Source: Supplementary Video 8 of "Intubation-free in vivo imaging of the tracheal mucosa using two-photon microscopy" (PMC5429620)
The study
The authors built a window with adjustable side supports that steadies the surgically exposed trachea of living, anaesthetised, spontaneously breathing mice without a tube inside it, and use it to film the airway lining by two-photon microscopy.

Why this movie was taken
To view intraepithelial dendritic cells together with the surrounding tissue in a mouse imaged without intubation. The mouse is a CD11c-EYFP x UBC-TdTomato cross: dendritic cells are yellow; TdTomato (red) is a universal reporter, especially bright in the tracheal epithelium. Evans blue, injected into the blood just before imaging, shows vessels in cyan. The caption does not explain the dark blue signal. The large panel is the XY view; the panels to the right and below are side views (YZ and XZ) of the same volume. Scale bar 150 µm. The clock (hh:mm:ss) runs from 0 to 1 h 09 min over 70 frames, about 1 min apart.

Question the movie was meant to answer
How do the dendritic cells and their extensions behave over time, and where do the extensions lie relative to the epithelium?

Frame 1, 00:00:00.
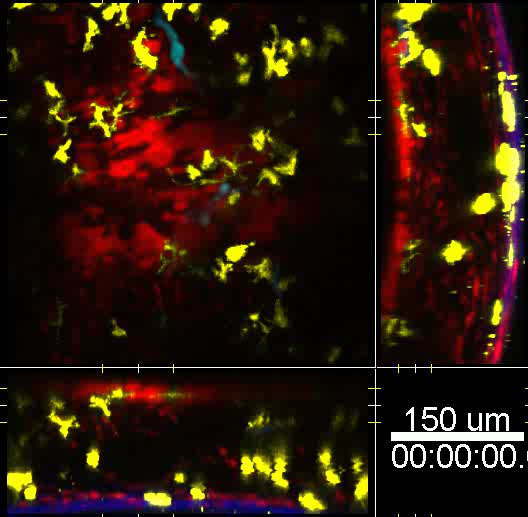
The mouse tracheal wall is a layered barrier, and its CD11c-EYFP dendritic cells act as sentinels within it. In airways generally, these cells sit in and just under the epithelium, sample antigen with their dendrites, and can carry it to lymph nodes to prime T cells. The movie asks whether the extensions move while the cell bodies stay put, and whether they remain within the epithelium or reach toward the lumen, in an animal whose lining has not been scraped by a tube.

At time zero the side views show the wall in depth. TdTomato-bright epithelium forms a continuous band on one face, and the unexplained signal, probably second-harmonic light from collagen, marks the outer connective tissue on the other. The dim region between, dotted with small TdTomato cells, is probably stroma and cartilage.

The dendritic cells near the epithelium are branched, with several thin processes each. In the side views some lie against the band's inner edge and overlap it, but none clearly crosses to the lumen. EYFP cells near the outer surface look larger and rounder, perhaps a different CD11c population such as macrophages, though saturation may hide fine processes. Evans blue fills short vessel segments close to the epithelial dendritic cells, with no obvious leak. One frame cannot show motility.

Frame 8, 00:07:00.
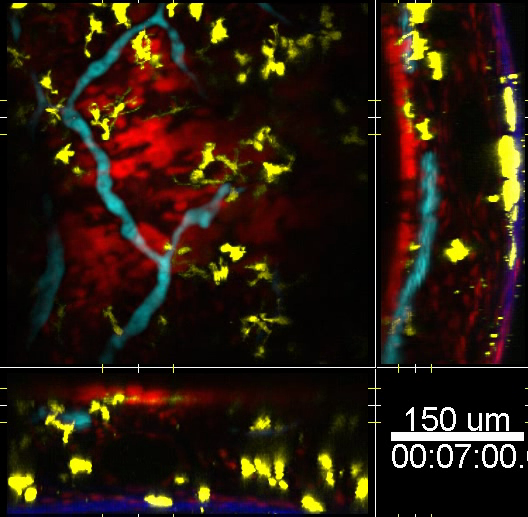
Evans blue now fills a connected vessel network under the epithelium, so the short segments at time zero were only part of it. Most of the main vessel fills within the first minute, one upstream or downstream arm catches up by the next, and a neighbouring vessel also appears. The dendritic cells barely shift in that minute, so arriving dye, perhaps through slow or uneven flow, explains this better than tissue movement. The vessel is wide and irregular, probably a venule, and no dye haze surrounds it.

Epithelial dendritic cells mostly hold position while changing shape. One beside the vessel's upper bend goes from compact to lattice-like, and a pair near the vessel's side branch now outlines an open loop, consistent with actin-driven extension and retraction. Their processes still stay on the inner side of the epithelium or overlap it, without clearly reaching the lumen.

Some deeper EYFP cells do move: one migrates sideways at about 2 µm per minute, and a rounded cell near the outer wall progressively leaves the side-view slice.

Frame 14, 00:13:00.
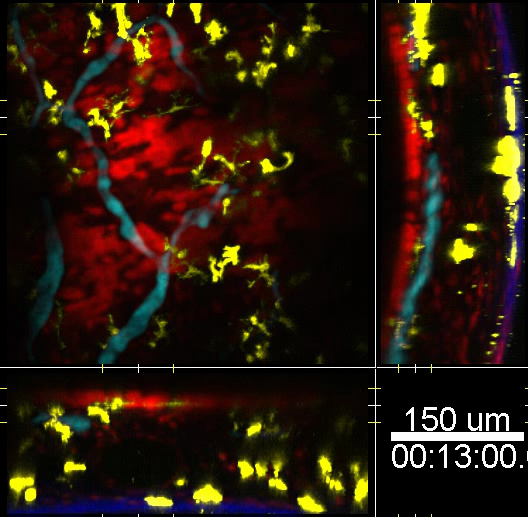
Dendritic cells near the epithelium keep probing with their processes while most bodies stay in place. The clearest is a cell beside the vessel's side branch: over about five minutes, its faint process becomes a thick, hooked arm roughly 40 µm long, while the lower part of its body shortens. Actin-driven protrusion with cytoplasm flowing into the arm would explain this, although an arm tilting into the imaged layer could look similar. Two cells farther along that vessel spread toward each other until their outlines nearly join; whether they touch is unresolved.

A thin, branched process above the brightest epithelium lies flat, and in the side view its EYFP peaks about 3 µm to the stromal side of the TdTomato band's brightest plane. This suggests lateral spread in the basal half of the epithelium or along its base; each side view sums tissue about 40–80 µm thick, so finer placement is uncertain. None clearly reaches the lumen. In mouse trachea elsewhere, probing dendrites also stayed out of the lumen (PMC4366375).

Deep EYFP cells also change, with one at the outer wall enlarging in section and another appearing beside a stromal cell.

The whole wall shifts about 6 µm toward its outer side within the imaged volume, so the main vessel's apparent thinning and neighbouring cells' fading may be drift rather than constriction or retraction.

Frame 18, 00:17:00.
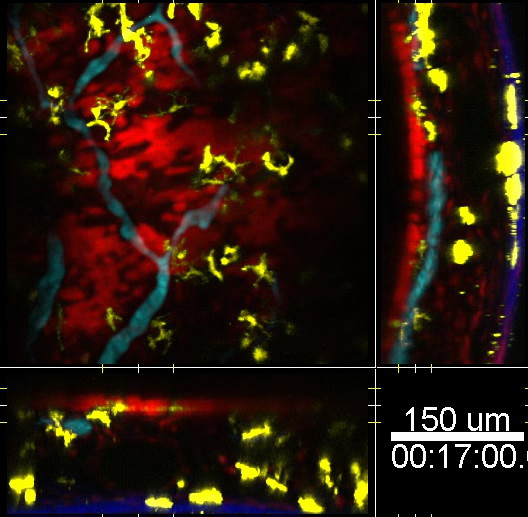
The dendritic cells near the epithelium are reshaping their bodies as well as their processes. The hooked cell keeps its long arm for about three minutes; the cell then opens into a thin-backed C as its original body thins. This weakens a simple tilt explanation and suggests that cytoplasm is redistributing along the cell, probably driven by actin and myosin.

Contacts remain temporary. The bulky cell mass beyond the vessel's side branch divides stepwise into an elongated piece and a small ring-like one, either two cells parting or one whose bridge leaves the imaged layer. Nearer the side branch's tip, another cell spreads until its outline joins its branched neighbour. By the lower vessel, one cell spreads branches while its counterpart across the vessel shortens.

The flat, branched process persists, still a few micrometres to the stromal side of the TdTomato band's brightest plane, so probing stays lateral and basal, with no clear luminal crossing.

Deep cells are also moving: one shrinks and leaves the side-view slice within three minutes, while another enlarges and shifts, probably crawling through the slice.

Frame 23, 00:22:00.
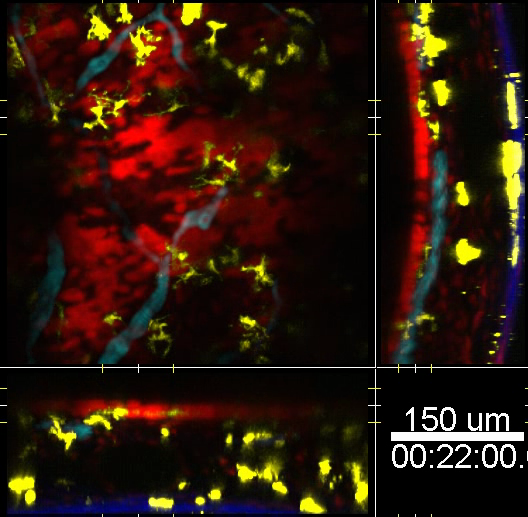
Two behaviours are now clearly separate: the dendritic cells at the epithelium stay anchored, while EYFP cells in the deeper stroma crawl. In the YZ side view, one stromal cell travels steadily parallel to the epithelium at about 5 µm per minute, elongating as it goes. This view bows like a cross-section of the tube, so the path probably runs around the trachea rather than along it. A stromal cell nearer the epithelium barely moves for two minutes, then heads the opposite way. Opposite directions cannot come from tissue drift, so this is probably amoeboid, actomyosin-driven migration. A larger neighbour only pushes out a blunt protrusion. In other mouse conducting airways, branched intraepithelial cells are likewise sessile and amoeboid subepithelial ones migrate (PMC7053491).

The whole wall shifts a further 4 µm or so toward its outer side. The main vessel dims in the face view yet stays filled in the side view, which supports drift over constriction. Drift probably also explains much of the late fading of the C-shaped cell and of the recently separated pair, so that separation may not have been two cells parting.

Fine branches beside the upper bend become clearer as this more luminal layer enters view, suggesting bodies lie beneath their thinnest processes. The flat process persists in the stromal half of the TdTomato band, with no clear luminal crossing.

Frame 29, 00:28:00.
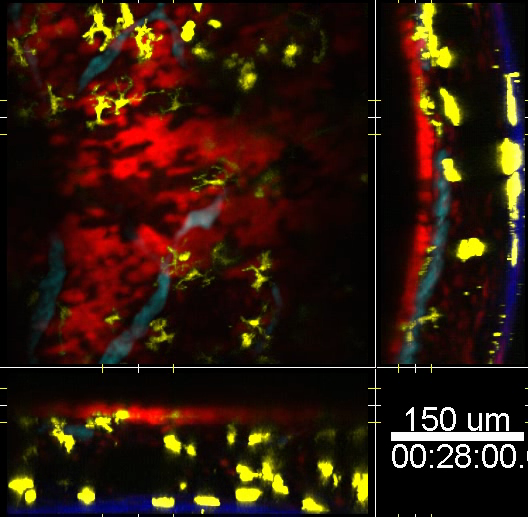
The separation between anchored epithelial cells and crawling stromal cells holds, but one crawler now leaves the deep stroma. In the YZ side view, it keeps travelling parallel to the epithelium at about 4 µm per minute, turns toward the epithelium and rounds up. In the last two minutes it meets the outer face of the subepithelial vessel. It may be following matrix fibres or chemokines, but overlap cannot prove contact, and nothing shows it crossing the vessel wall. The cell nearer the epithelium elongates to about 40 µm and heads toward it, narrowing their gap by more than a third. A shared cue is possible, but two cells could converge by chance.

Near the upper vessel bend, a compact EYFP cell separates from a bulky mass.

Epithelial dendritic cells keep rearranging branches while their bodies largely stay put. A further 2–3 µm shift of the wall toward its outer side probably explains why the branched cell at the side branch's tip loses its body while its fine lattice persists, supporting processes spread flat on the luminal side of the body. None clearly reaches the lumen.

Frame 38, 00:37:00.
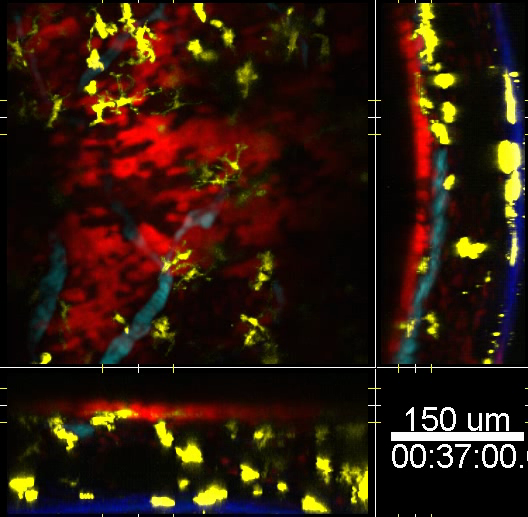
The crawling stromal cell passes the vessel and approaches the epithelium, so it was probably using or skirting the vessel's outer face rather than entering it. It slows between 30 and 32 minutes, then resumes, covering about 40 µm parallel to the epithelium overall. By 36 minutes it stretches obliquely toward the TdTomato band, its tip reaching the epithelium's inner edge without visibly crossing it. It may be joining the sentinel layer, though it could turn back.

The cell that was approaching it leaves the YZ slice sideways and slightly deeper into the stroma, as the XZ side view shows. The two pass rather than meet, weakening the shared-cue idea. A third cell separates from the upper cluster and travels about 25 µm, while the large stromal cell only reshapes its blunt lobes.

At the side branch's tip, the dendritic cell regains a bright body and extends a forked arm. Slight reversal of the drift may help restore the body, and a neighbouring vessel branch. Its arm still spreads laterally, with no clear luminal crossing.

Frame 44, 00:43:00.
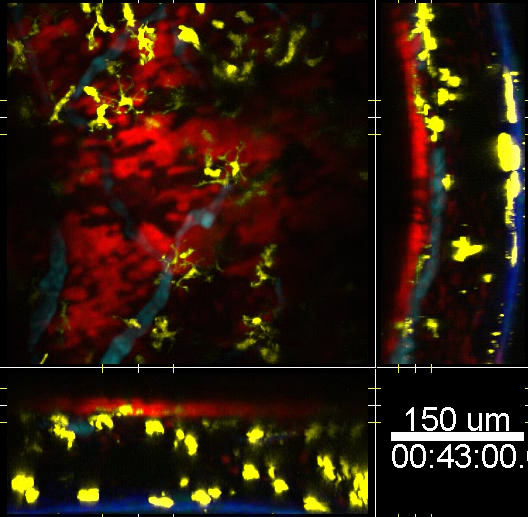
The crawling stromal cell settles just beneath the epithelium. It pulls in its oblique, deeper rear and becomes compact against the inner edge of the TdTomato band, advancing only about 2 µm per minute instead of 5. Adhesion there could explain the slowing, but it has not visibly entered the band or grown fine dendrites. The cell that left the YZ slice now also stretches toward the epithelium. Its tip rises about 15 µm, much more than the lining's slight shift, so a shared cue is again plausible but unproven. Two other stromal EYFP cells close their gap until their outlines meet.

In the face view, a dim EYFP cell extends a crescent-shaped arm, then gathers its body into it about 20 µm away. No side view covers it, so it may lie in the stroma rather than at the epithelium. Near the side branch's tip, a faint lattice beside the branched cell becomes a thick hook from about 40 minutes, through cytoplasmic redistribution or entry into the slice. Extensions near the epithelium still spread mainly sideways, without clear luminal crossing.

From about 37 minutes, Evans blue begins to build in the outer wall, well away from the subepithelial vessels. Leak there after surgery, or binding to matrix, could do this.

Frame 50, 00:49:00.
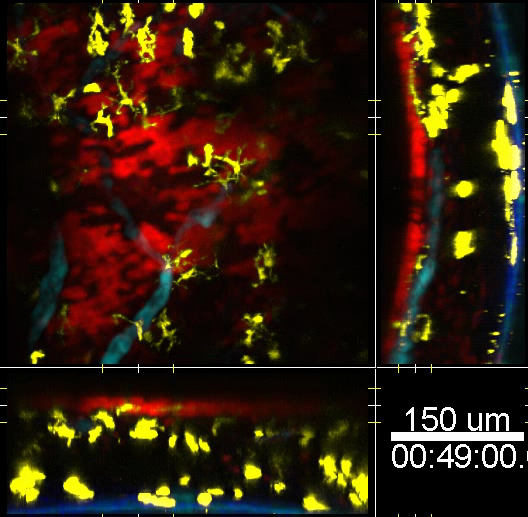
The stromal EYFP cells keep forming short-lived groups, and the one that settled beneath the epithelium now gains a neighbour. The two deeper cells that met at 43 minutes part by 45; one stretches back into the stroma, while the other extends toward the settled cell until their outlines join at 48 minutes. The combined mass also widens in the other side view. This may be real contact or attraction to the same niche, but signalling is not shown. A rounded cell appears at 48 minutes and grows in section over two minutes, nearly 70 µm from its lobed neighbour, so it probably crawled into the slice rather than budding off.

Near the upper bend, a rod-shaped dendritic cell becomes star-like by 45 minutes, and its neighbour spreads processes spanning roughly 75 µm. At the side branch's tip, the hook straightens, then arches into its branched neighbour, suggesting it may belong to that cell. Processes still spread laterally, without clear luminal crossing.

Evans blue keeps rising in the outer wall.

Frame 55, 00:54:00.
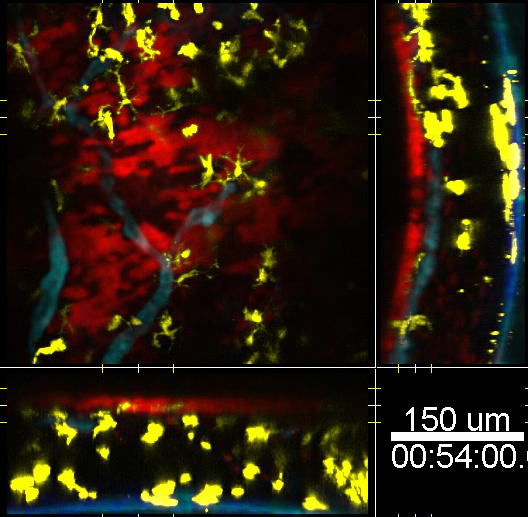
A second stromal EYFP cell now climbs to the epithelium, so movement toward this boundary is not unique to the first crawler. The XZ side view shows it stretching toward the epithelium at 51–52 minutes, then gathering just beneath the TdTomato band by 54, about 20 µm closer to the lumen than it began. A compact cell enters the face view at the matching position, so this is genuine ascent rather than a change in outline. Actin-driven migration toward an epithelial cue is plausible, but the cue is unseen.

The group around the settled cell loosens: its upper partner curls into a C and separates at 53–54 minutes, so any contact was brief. At the side branch's tip, two distinct star-shaped cells emerge, weakening the earlier idea that the hook belonged to its neighbour.

By the lower vessel, a dendritic arm spans the vessel at 52–53 minutes and then appears broken. The wall hardly shifts in depth in that minute, so thinning or retraction of the arm is more likely than drift. Blood supply does seem to change: the lower-edge vessel brightens at 53, and at 54 the lower part of the main vessel dims by about 40% as its upper bend reappears. Extensions overlap the epithelium, without clear luminal crossing.

Evans blue in the outer wall has about doubled since 35 minutes, and a faint haze spreads in the stroma beside the vessel at one end of the field.

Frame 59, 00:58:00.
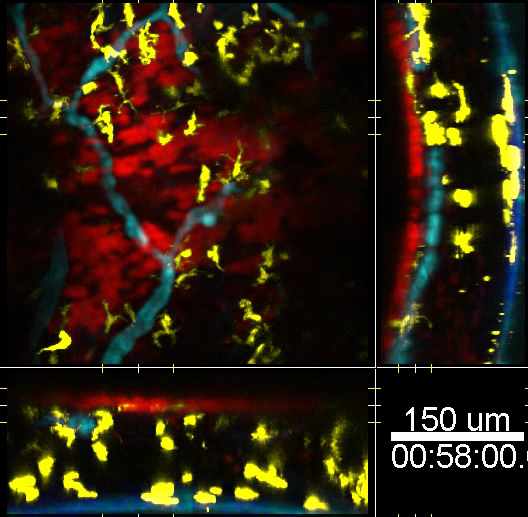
The main vessel under the epithelium fills with more Evans blue within the last minute. Its signal in the side view roughly doubles at 58 minutes, and it brightens in the face view too, while the epithelium hardly shifts, so fresh dye or restored flow explains this better than drift. The vessel by the lower edge had halved its signal one minute earlier, perhaps as flow redistributes. Dye is not confined to vessels: the outer wall keeps filling, and a faint haze grows in the stroma beside the vessel at one end of the field. Local leak there is likely, although most of the subepithelial network stays sharply outlined.

Stromal cells continue arriving beneath the epithelium. One bulky EYFP mass stretches, then resolves into upper and lower bodies by 58 minutes as a cell appears at nearly the matching place in the face view. This is probably a pair separating, with one rising. The nearby C-shaped cell also resolves into rounded and crescent-shaped parts.

Flanking the lower vessel, two compact dendritic cells become forked, while one star-shaped cell at the side branch's tip retracts its points into a rod. The flat process persists about 3 µm to the stromal side of the TdTomato band's brightest plane, without clear luminal crossing.

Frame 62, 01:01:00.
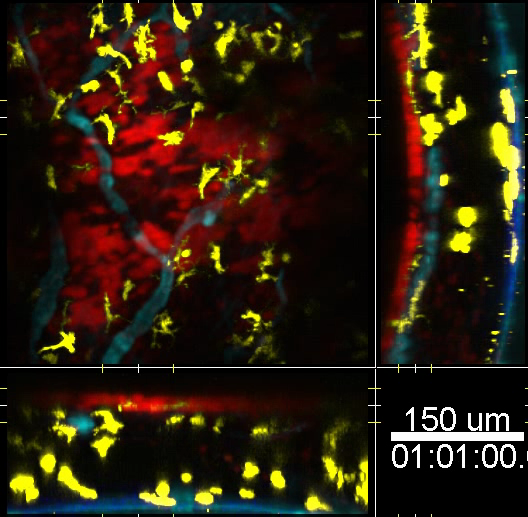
The stromal EYFP cells keep crawling and regrouping: the rounded cell that appeared at 48 minutes travels steadily parallel to the epithelium at about 7 µm per minute and nearly meets its lobed neighbour, which hardly moves. One-sided approach suggests active migration toward that neighbour or a shared niche, but could be chance. Nearer the epithelium, the crescent-shaped cell thins its trailing end into a tail, then gathers it in, as in amoeboid rear retraction. The upper body of the separated pair rises slightly, and a compact cell appears at its matching place in the face view, supporting another ascent. The cell that climbed at 51–54 minutes stays beneath the epithelium, where its compact body draws out into a slender, curved form.

At the side branch's tip, the rod-shaped cell forks again, so its retraction was reversible. By the lower vessel, processes lengthen along the epithelium's inner edge, again without clear luminal crossing.

The main vessel dims again in the face and side views while the epithelium stays level and the lower-edge vessel stays dim. This favours fluctuating perfusion, though here without a matching rise in the other vessel. Evans blue goes on spreading in the outer wall and in the stroma at one end of the field.

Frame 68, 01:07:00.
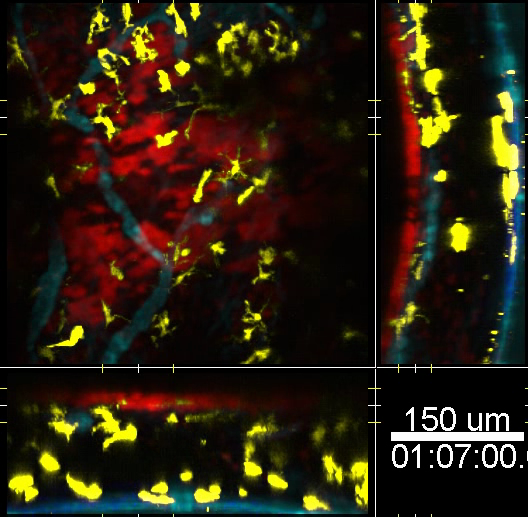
The crescent-shaped stromal cell, having gathered in its tail, now moves to the epithelium and joins the group settled there. Both side views show its deeper EYFP body stretching sideways, then rising about 13 µm; outlines meet from about 1:02 in one view and 1:04 in the other, without entering the TdTomato band. Agreement between the views supports real ascent, probably actomyosin-driven; the cue remains unseen. Deeper in the stroma, the rounded crawler meets its lobed neighbour at 1:03 and their outlines stay joined, although they may only overlap. Elsewhere, a dim EYFP column about 40 µm tall links a stromal body to one nearer the epithelium: perhaps one climbing cell, or several stacked ones.

The cell that climbed at 51–54 minutes flattens: in the face view its body thins into long, faint processes, and the side view shows a matching flat strip about 10 µm beneath the band's inner edge. A stromal crawler thus seems to take on a dendritic, laterally spread form under the epithelium, although a neighbour's arm briefly joins it and may supply part of the strip. It shows no luminal crossing. At the side branch's tip, the forked cell becomes a rod again, while its neighbour keeps radiating fine dendrites, so reshaping is reversible and cell-specific.

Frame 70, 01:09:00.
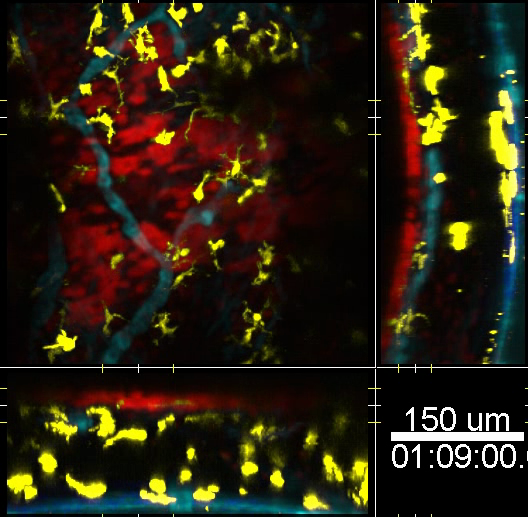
The group beneath the epithelium loosens again: after about six minutes with joined outlines, the newly arrived cell separates in one side view. The upper cell curls against the vessel while the arrival elongates along the tracheal wall, and a gap opens by 1:09. The lower cell stays at about the same depth, so reshaping broke the apparent contact rather than descent; in the other side view their outlines still overlap. The EYFP column thins and breaks into pieces, favouring several stacked cells over one climber.

Near the lower-edge vessel, a cell shifts its body about 15 µm toward its thin process, which therefore probably acted as a leading arm, with actomyosin drawing the body after it. At the side branch's tip, the rod forks again and extends an arm toward its star-shaped neighbour.

The main vessel brightens as the lower-edge vessel fades, as at 57–58 minutes. Fluctuating perfusion fits, although slight tilting remains possible. Dye in the outer wall has more than tripled since 35 minutes, and the stromal haze beside one end of the vessel is at its strongest, so leak or matrix binding is sustained, not a flicker.

Over the hour, extensions remodel within minutes and lie under, against or overlapping the epithelium. No clear luminal crossing is seen, though very fine processes could be missed.

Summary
The tracheal wall keeps CD11c-EYFP cells in at least two settings. Branched dendritic cells lie along the inner edge of the TdTomato epithelium, and rounder EYFP cells, perhaps including macrophages, occupy the stroma and outer wall. At time zero few vessels are filled; by 7 minutes Evans blue outlines a subepithelial network. Through the hour, near-epithelial cells extend, fork and retract processes within minutes, probably by actin remodelling. One grows a hooked arm of about 40 µm by 13 minutes and becomes C-shaped by 17. Most bodies hold position.

Stromal cells crawl instead, at about 4–7 µm per minute. One moves parallel to the epithelium from 17 minutes, passes the vessel, and settles beneath the epithelium by 43. Another climbs by 54 and then flattens into long, thin processes by 67; a third, crescent-shaped cell rises to the settled group at 62–67. Their contacts form and break repeatedly. The whole wall shifts about 20 µm toward its outer side by 31 minutes and then more than half returns, which limits readings of individual processes.

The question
The movie answers the question partly. It clearly shows that extensions are dynamic while most near-epithelial bodies stay put: the cells at the side branch's tip differ in shape at 17, 43, 58 and 69 minutes, with one alternating between rod and fork late on. Position is less certain. A flat process stays within about 4 µm of the TdTomato band's brightest plane, toward its stromal side, and a later strip at 62–69 minutes lies about 10 µm beneath the band's inner edge; both support lateral, basal spreading. No extension clearly reaches the lumen. This agrees with the authors' caption to a magnified view of the same recording, which places the extensions in the plane of the basement membrane, and with other mouse tracheas, where dendrites did not enter the lumen (PMC4366375). The side views sum tissue about 40–80 µm thick, so overlap cannot prove that processes run between epithelial cells; axial blur, drift, saturated EYFP and one-minute sampling could hide fine or brief crossings.

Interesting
First, EYFP cells gather beneath the epithelium: in the zone within about 40 µm of it, EYFP area roughly doubles in one side view and triples in the other by about 50 minutes, then levels off. Elsewhere, mouse tracheal dendritic cells averaged under 1 µm per minute (PMC4366375), so these crawlers are fast. This could be normal patrolling by subepithelial cells, or recruitment by surgery or laser exposure. I am confident of individual ascents, and moderately so of a net rise in these slices, which sample only part of the volume. Tracking whole volumes at different laser doses, with chemokine-receptor blockade and macrophage markers, would test this.

Second, Evans blue builds up outside vessels. The outer wall is steady until about 35 minutes, then rises more than threefold by 69, and from about 47 minutes a haze spreads in the stroma beside the vessel at one end of the field. Most of the subepithelial network stays sharply outlined. Vessels may leak after surgical exposure, or dye may bind matrix in the outer wall. I am confident of the rise, but not its source. Large fluorescent dextran, compared between gentle and rougher surgery, would help.

Third, the main and lower-edge vessels mostly brighten and fade together over the first 50 minutes, but change in opposition at 57–58 and 68–69, perhaps because flow redistributes. Confidence is low to moderate, since only two such episodes occur and tilt could contribute. Fast line scans of red-cell velocity would decide.

